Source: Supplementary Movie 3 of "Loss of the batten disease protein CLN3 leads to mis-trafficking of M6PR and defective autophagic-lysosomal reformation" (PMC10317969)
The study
The authors remove or overexpress CLN3, a membrane protein mutated in Batten disease, in cultured human cells, and test what it does in protein trafficking and in lysosomes, including autophagic lysosomal reformation, the process that makes new lysosomes from existing ones during long starvation.

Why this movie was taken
It shows live ARPE19 cells with CLN3 knocked out, starved of serum and glutamine for 16 h; a companion movie shows wild-type cells treated the same way. Cells took up fluorescent dextran for 1 h the evening before, then were washed, so that dextran labels lysosomes (apparently the white signal; the colours are not stated). Nuclei were stained with Hoechst (apparently blue). Single panel, confocal super-resolution microscopy. The Methods give 3 s between frames for at least 50 cycles; the file has 50 frames, so about 2.5 min if that applies here. Playback is 5 frames per second. No clock or scale bar is visible in the frames supplied.

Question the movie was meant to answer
What are the shape, size, arrangement and movement of dextran-labelled lysosomes in starved cells without CLN3, and do they change over the film?

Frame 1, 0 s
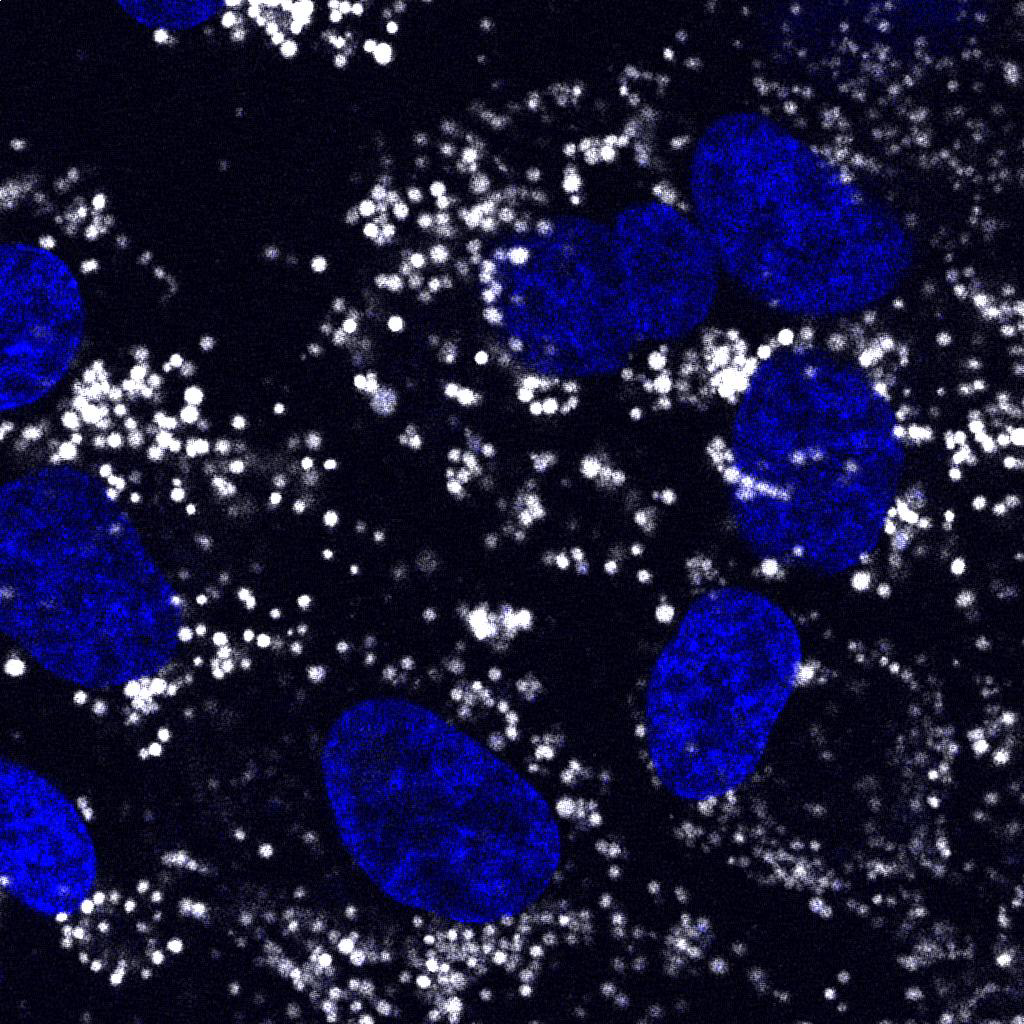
These cells, from a human retinal pigment epithelium line, took up dextran by endocytosis and passed it to lysosomes, which cannot digest it, so each spot reports a dextran-loaded lysosome or autolysosome; Hoechst marks the nuclei. In starvation, falling mTORC1 activity triggers autophagy, and autophagosomes fuse with lysosomes, using up the free lysosomal pool. In other cells, as digestion releases nutrients, mTORC1 recovers and autolysosomes extend membrane tubules along microtubules, which are cut into proto-lysosomes that mature. After 16 h without serum and glutamine, this reformation should be under way, and the film asks whether it proceeds without CLN3.

Here the lysosomes are overwhelmingly separate, rounded bodies. Many crowd beside nuclei in dense clusters, some in rings or short chains, while others scatter through the cytoplasm. Dextran load varies, with dimmer, finer spots in some cells, perhaps from lower uptake or lysosomes outside the focal plane. The one clear linear structure lies across an indented nucleus, probably in a fold or just above or below it; it could be a short tubule or a row of touching lysosomes. Long tubules are otherwise not evident, which fits impaired reformation, but tubules with little dextran would be missed, and one frame shows neither movement nor a difference from wild type.

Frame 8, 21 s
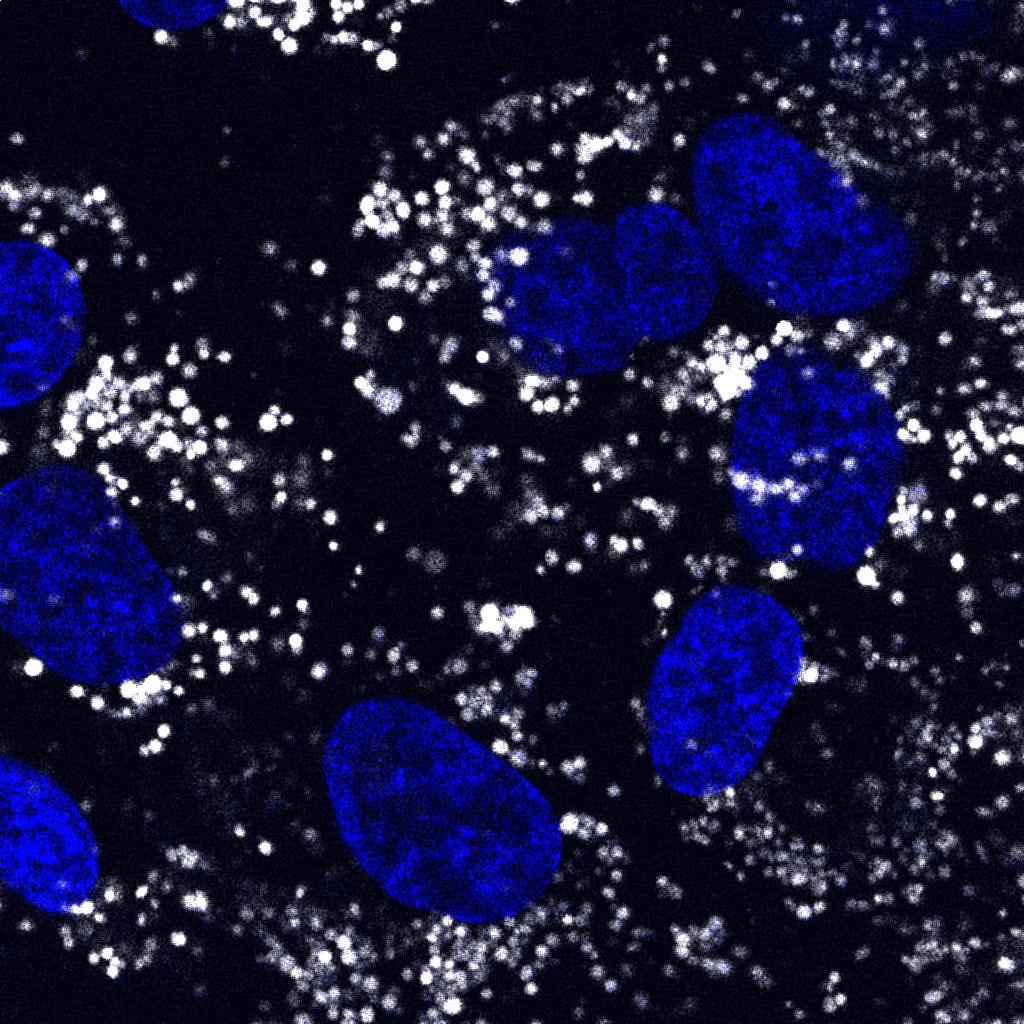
Without CLN3, the lysosomes still move, but over these 21 s they mostly jostle and regroup as rounded bodies, with no clear tubule growing out. Many stay nearly fixed, including the rosette beside the paired nuclei and several isolated lysosomes nearby, probably held by tethers, neighbouring organelles or crowding. Others shift: the group above the paired nuclei rearranges, a small bright group appears in the cytoplasm between cells' clusters, and the loose ring near the lower-left nucleus opens up. Nuclei barely move, so this is organelle motion, probably short motor-driven runs on microtubules mixed with diffusion, though some lysosomes may simply enter or leave the focal plane.

The linear structure over the indented nucleus now looks beaded, favouring a row of touching lysosomes over a tubule, although a tubule that broke or left focus remains possible. A larger body with dimmer, patchy dextran persists without visible extensions; it may be an autolysosome with diluted dextran.

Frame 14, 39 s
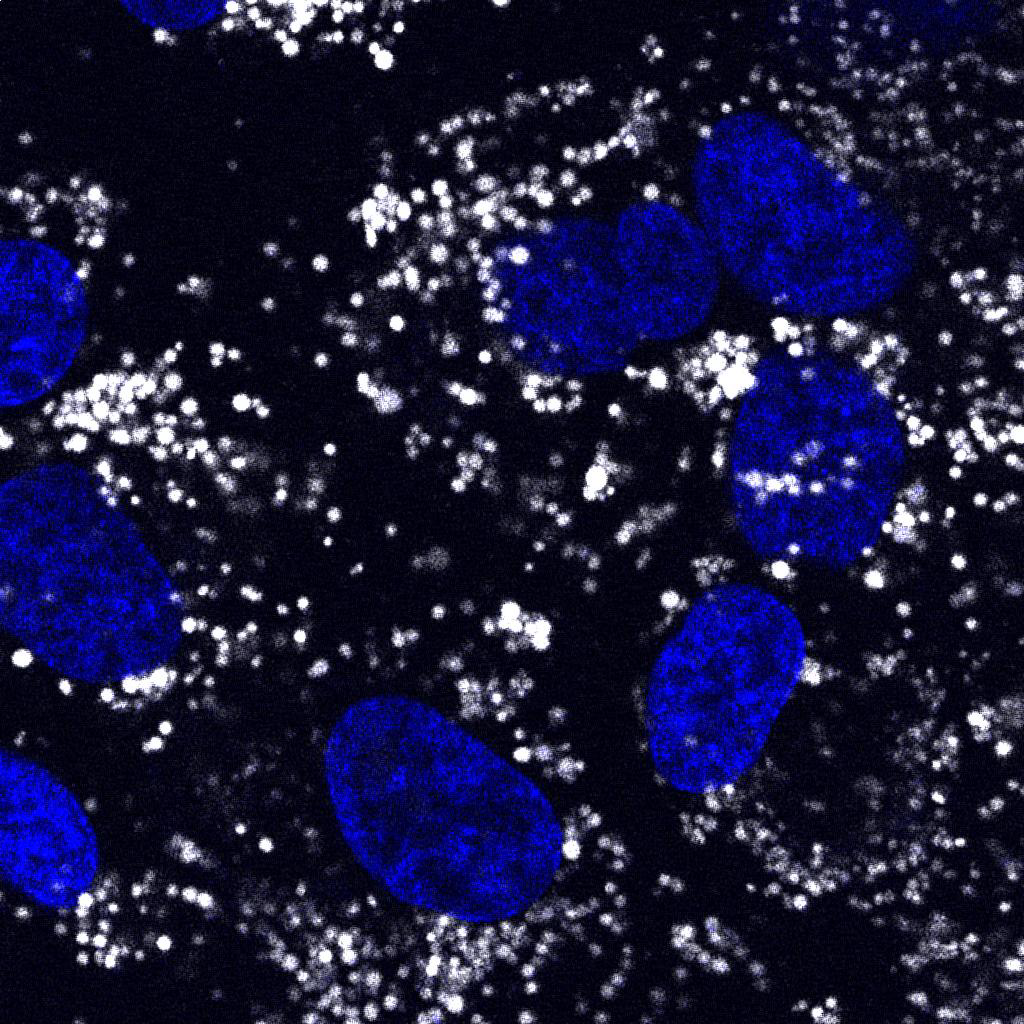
The lysosomes without CLN3 keep exchanging neighbours while staying mostly rounded. In the cytoplasm above the lower central nucleus, the compact bright group turns from a nearly level row to a slanted one over several steps while its members stay together, as if they were tethered to each other or held on shared microtubules. Further up, a large lysosome shines intensely from 33 s within a loose group, and smaller ones gather beside it. A bright, round lysosome sat in almost the same place in the first seconds and dimmed there by 24-27 s, so one lysosome leaving focus and returning is likelier than a fast arrival; fusion is possible, but no merging is resolved.

Nearby, dimmer lysosomes draw into a slanted, blurred band by 39 s, which formed as separate spots came together, so clustering is likelier than tubulation. The row over the indented nucleus persists as distinct beads. The first good tubule candidate is elsewhere: left of the paired nuclei, a lysosome puts out a very faint, straight thread at about 30-36 s, roughly a tenth of a nucleus long. Its dextran is only a small fraction of the lysosome's, as expected for a thin tubule.

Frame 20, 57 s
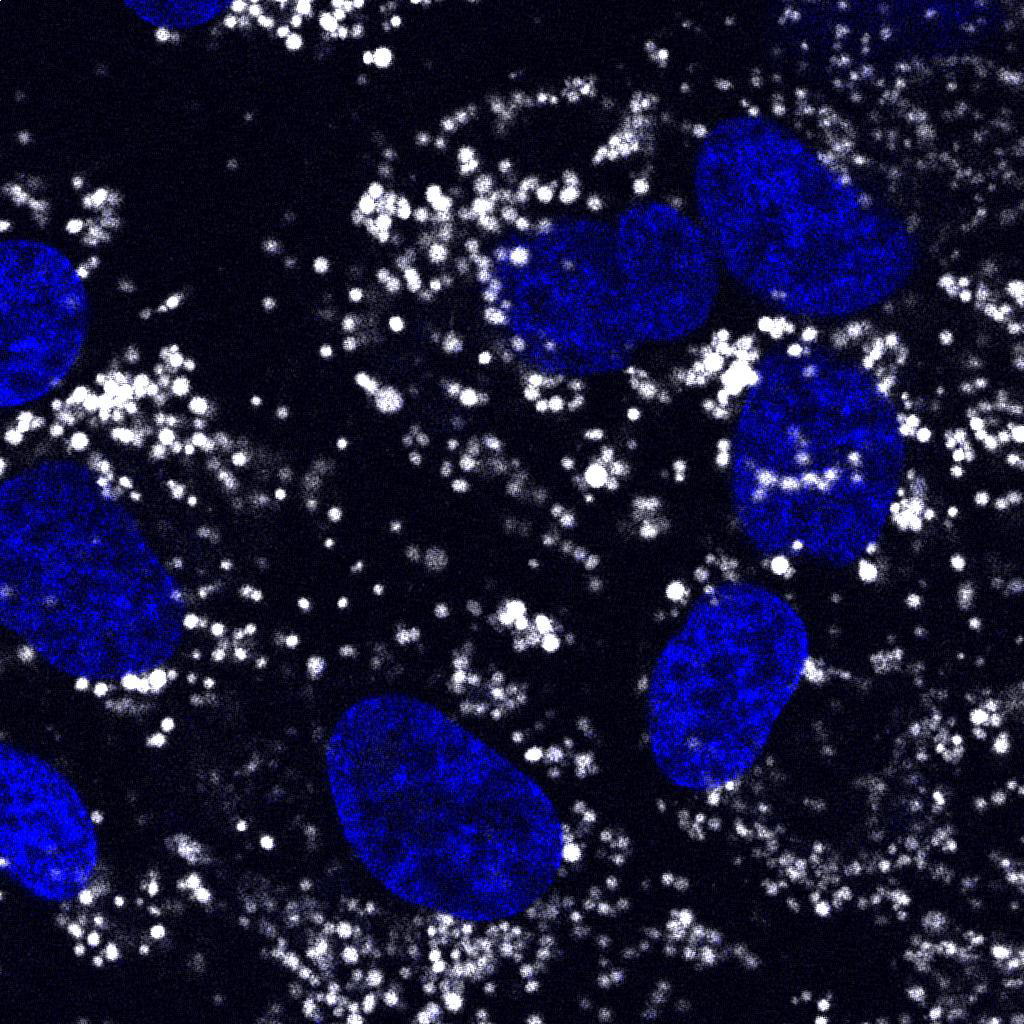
Without CLN3, the lysosomes continue to regroup as rounded bodies, but one small cluster briefly looks like a short tubule. In the sparse cytoplasm above the dense cluster between the left-hand nuclei, it stretches from about 48 s. At 54 s it is a bright lysosome with small separate spots lined up ahead of it, and by 57 s the whole line has moved on in that direction as a slanted streak led by one separate spot. Lysosomes travelling in a row on one microtubule fit this best; a short tubule that has just been cut remains possible, because the steps between are lost at 3 s per frame.

The thread left of the paired nuclei shortens over this interval, as a tubule pulling back into its lysosome would, or one tilting out of focus. The slanted band seen at 39 s rounds up into a clump, confirming clustering. The patchy larger body keeps a bright, slightly elongated lysosome pressed against it without lengthening, but it has brightened gradually, by roughly 40% since the start. It may be gaining dextran through that contact, or slowly entering focus. Two bright lysosomes near the dense cluster dim over a few frames, probably leaving focus.

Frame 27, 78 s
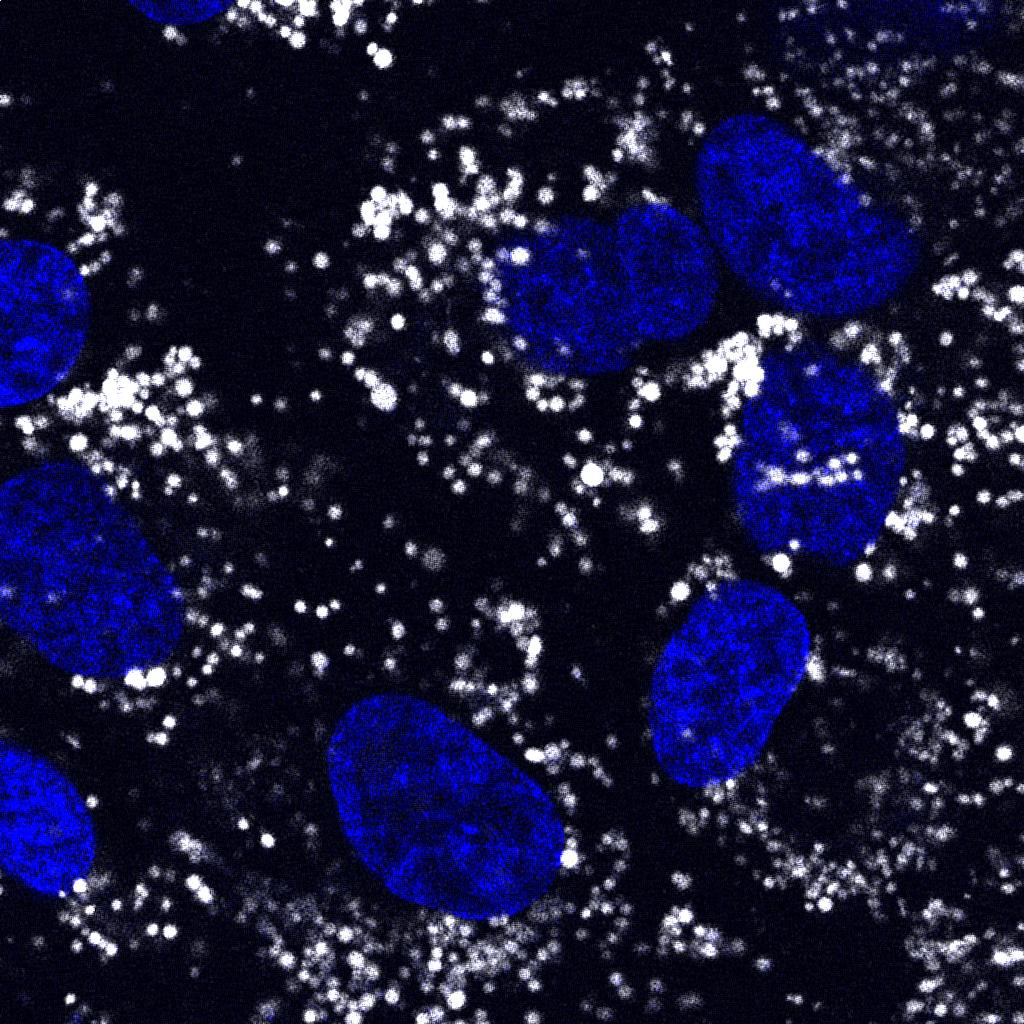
The lysosomes without CLN3 keep trading contacts, while one of them now gives real evidence of tubulation. Left of the paired nuclei, the faint thread is down to a stub at about 60-66 s, then its tip advances and by 72-78 s it is longer than before, about an eighth of a nucleus in length, and still joined to its lysosome. Shortening and regrowth from one lysosome are what a thin tubule drawn along a microtubule would show, although a thread moving in and out of focus could look similar. It is not seen to break.

Last interval's streak does not last: by 78 s only dim spots remain near its position, as moving lysosomes would leave. In the central cytoplasm, the compact bright group loosens into an open ring with its dimmer neighbours by about 75-78 s. Beside the indented nucleus, clustered lysosomes extend in a beaded chain along the nuclear edge, and the row over this nucleus gains a second line of beads, arguing further against one tubule. These rearrangements suggest reversible tethering plus short microtubule runs. The large bright lysosome looks briefly elongated around 66 s, then round again, probably because a neighbour touched it and left.

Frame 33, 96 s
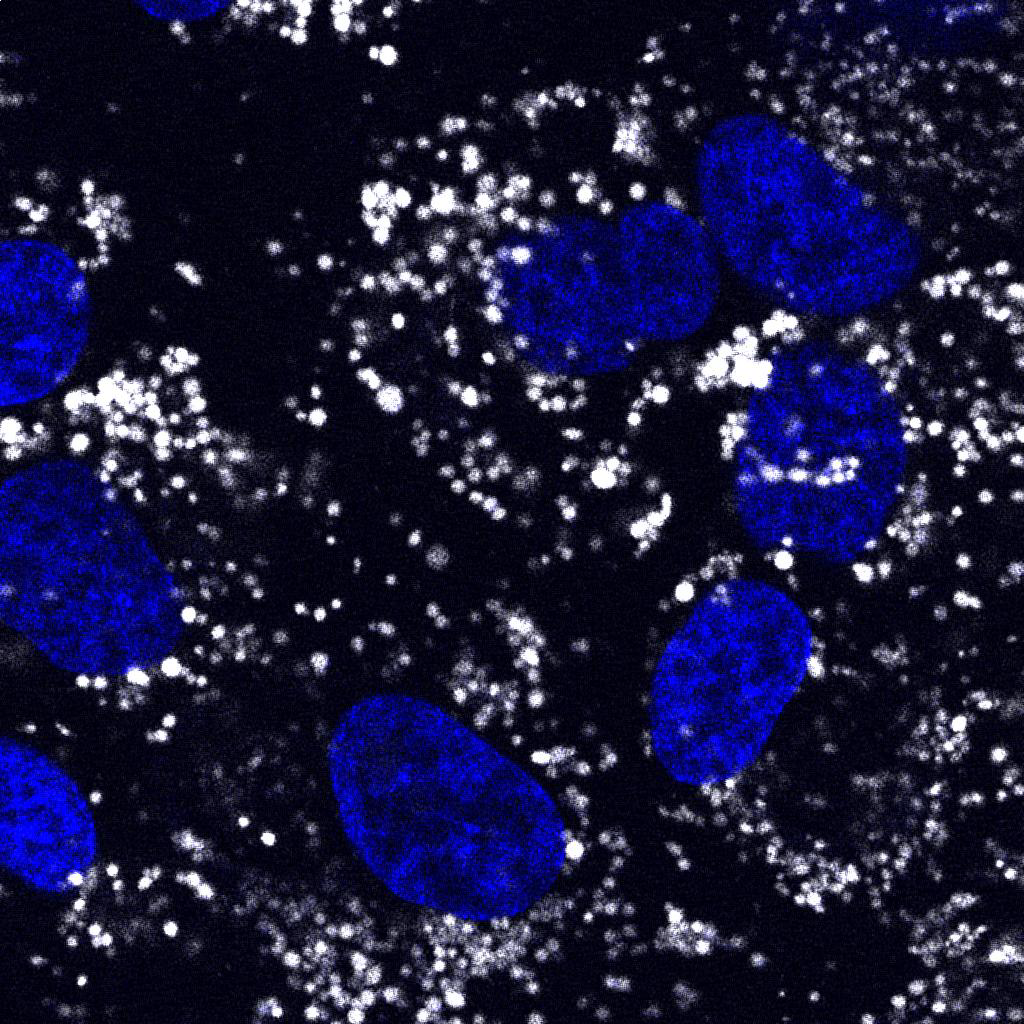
The lysosomes without CLN3 mostly keep regrouping as rounded bodies, and a new tubule look-alike turns out to be a docking pair. Below and beside the large bright lysosome, two touching lysosomes that have travelled together since about 45 s swing into line as a slanted rod at 84-87 s. They are still separate from the small cluster at 90-93 s, when they show as two unequal, then two similar round bodies. By 96 s they have met the cluster as its curved bright arm. Capture of this pair explains the arm better than tubule growth; fusion is unresolved.

The thread left of the paired nuclei lengthens further and nearly spans the gap to the next lysosomes, staying attached and uncut, so it remains the best tubule candidate. In the sparse cytoplasm near the left-hand cells, a bright, bent body of several touching lysosomes appears between 81 and 84 s, probably by moving into focus. The loose ring above the lower central nucleus loses its outline as one side becomes a slanted chain, and dimmer lysosomes line up as a curved row. The beaded chain beside the indented nucleus breaks while the cluster above it tightens, supporting reversible contacts. The formerly patchy larger body has become bright and nearly even, and stays round.

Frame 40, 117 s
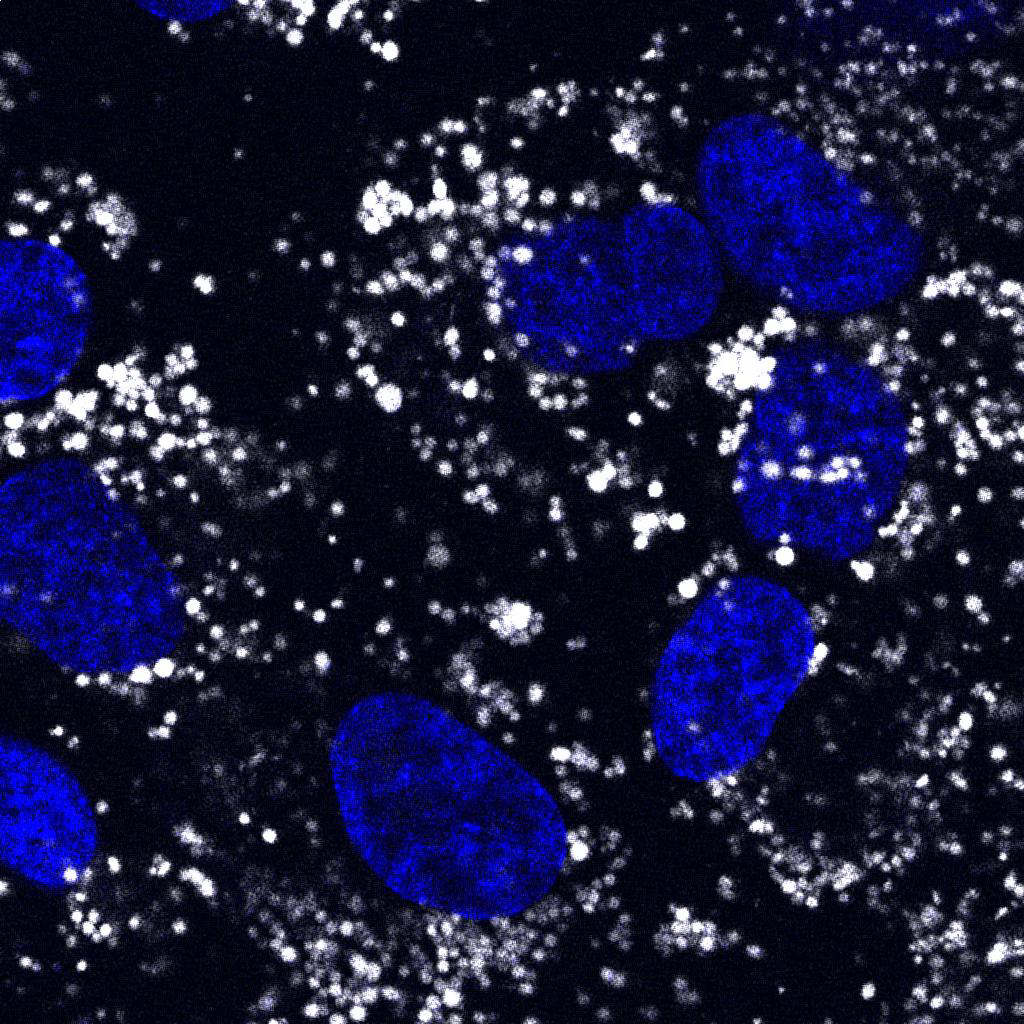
The lysosomes without CLN3 keep falling back to rounded shapes and compact groups. The curved arm of 96 s is gone by 99 s as its two lysosomes fold into the cluster, and a separate round lysosome later lies beside the clump, so docking explains the arm, not growth. Likewise, a short rod in the sparse cytoplasm between the left-hand cell and the central cell looks rounded by 99 s, as a turning group of touching lysosomes would.

The clearest change is above the lower central nucleus, where the slanted chain draws into a tight clump by about 102-108 s and stays there with a bright core. Convergence along microtubules followed by tethering is probable; fusion could brighten the core, but tight packing would too. The curved row of dimmer lysosomes also breaks up.

The thread left of the paired nuclei persists, still rooted on its lysosome, and bends at about 108 s, as a flexible membrane tubule would. It wavers in length but is not seen to split, so it remains the only lasting tubule candidate. The larger body, now evenly bright with dextran, still has no extension.

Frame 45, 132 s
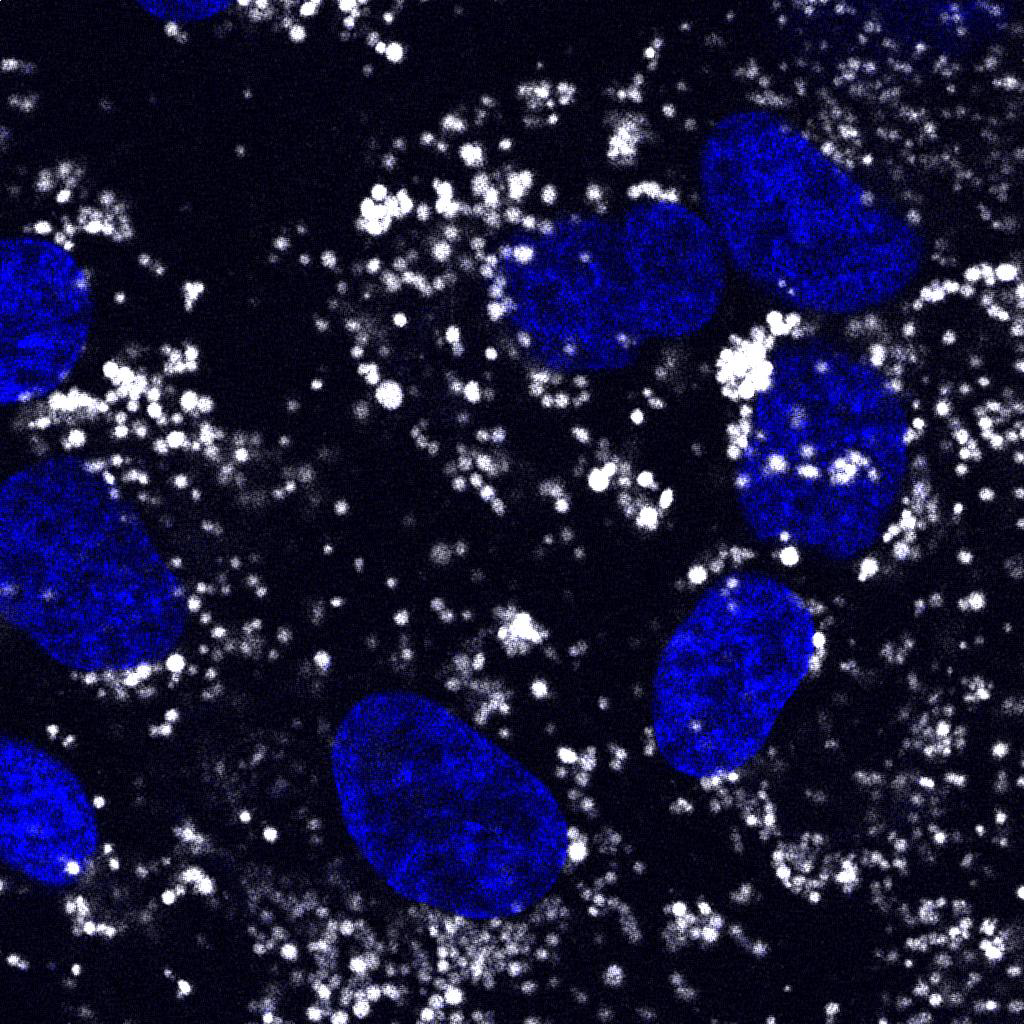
Lysosomes without CLN3 continue to form and break rows and clumps, still without a convincing tubule being cut. The row over the indented nucleus stays resolved as distinct beads, with several gathered at one end. That makes a line of touching lysosomes the best reading and a single tubule very unlikely.

Between the paired nuclei and the lower nuclei, a bright round lysosome meets the neighbouring clump by about 123 s. The group then spreads into an open, looped chain, as docking and tethering would produce; merging is not resolved. Nearby, a dim slanted row breaks into spots within about 6 s, and the clump above the lower central nucleus stays compact. Beyond the indented nucleus, a group draws out into a long arc with beaded parts, so alignment along a microtubule is likelier than tubulation.

The thread left of the paired nuclei is faint at 117-123 s, then at 126-129 s runs unbroken from its lysosome to the next ones, about a sixth of a nucleus in length. Whether it touches them or passes above or below is unresolved. It has now lasted about a minute without visible cutting; in other cells a control tubule was released after about 30 s, and one persisted and reached toward another lysosome when VPS34 was blocked (PMC4585463). A stalled tubule is therefore possible here.

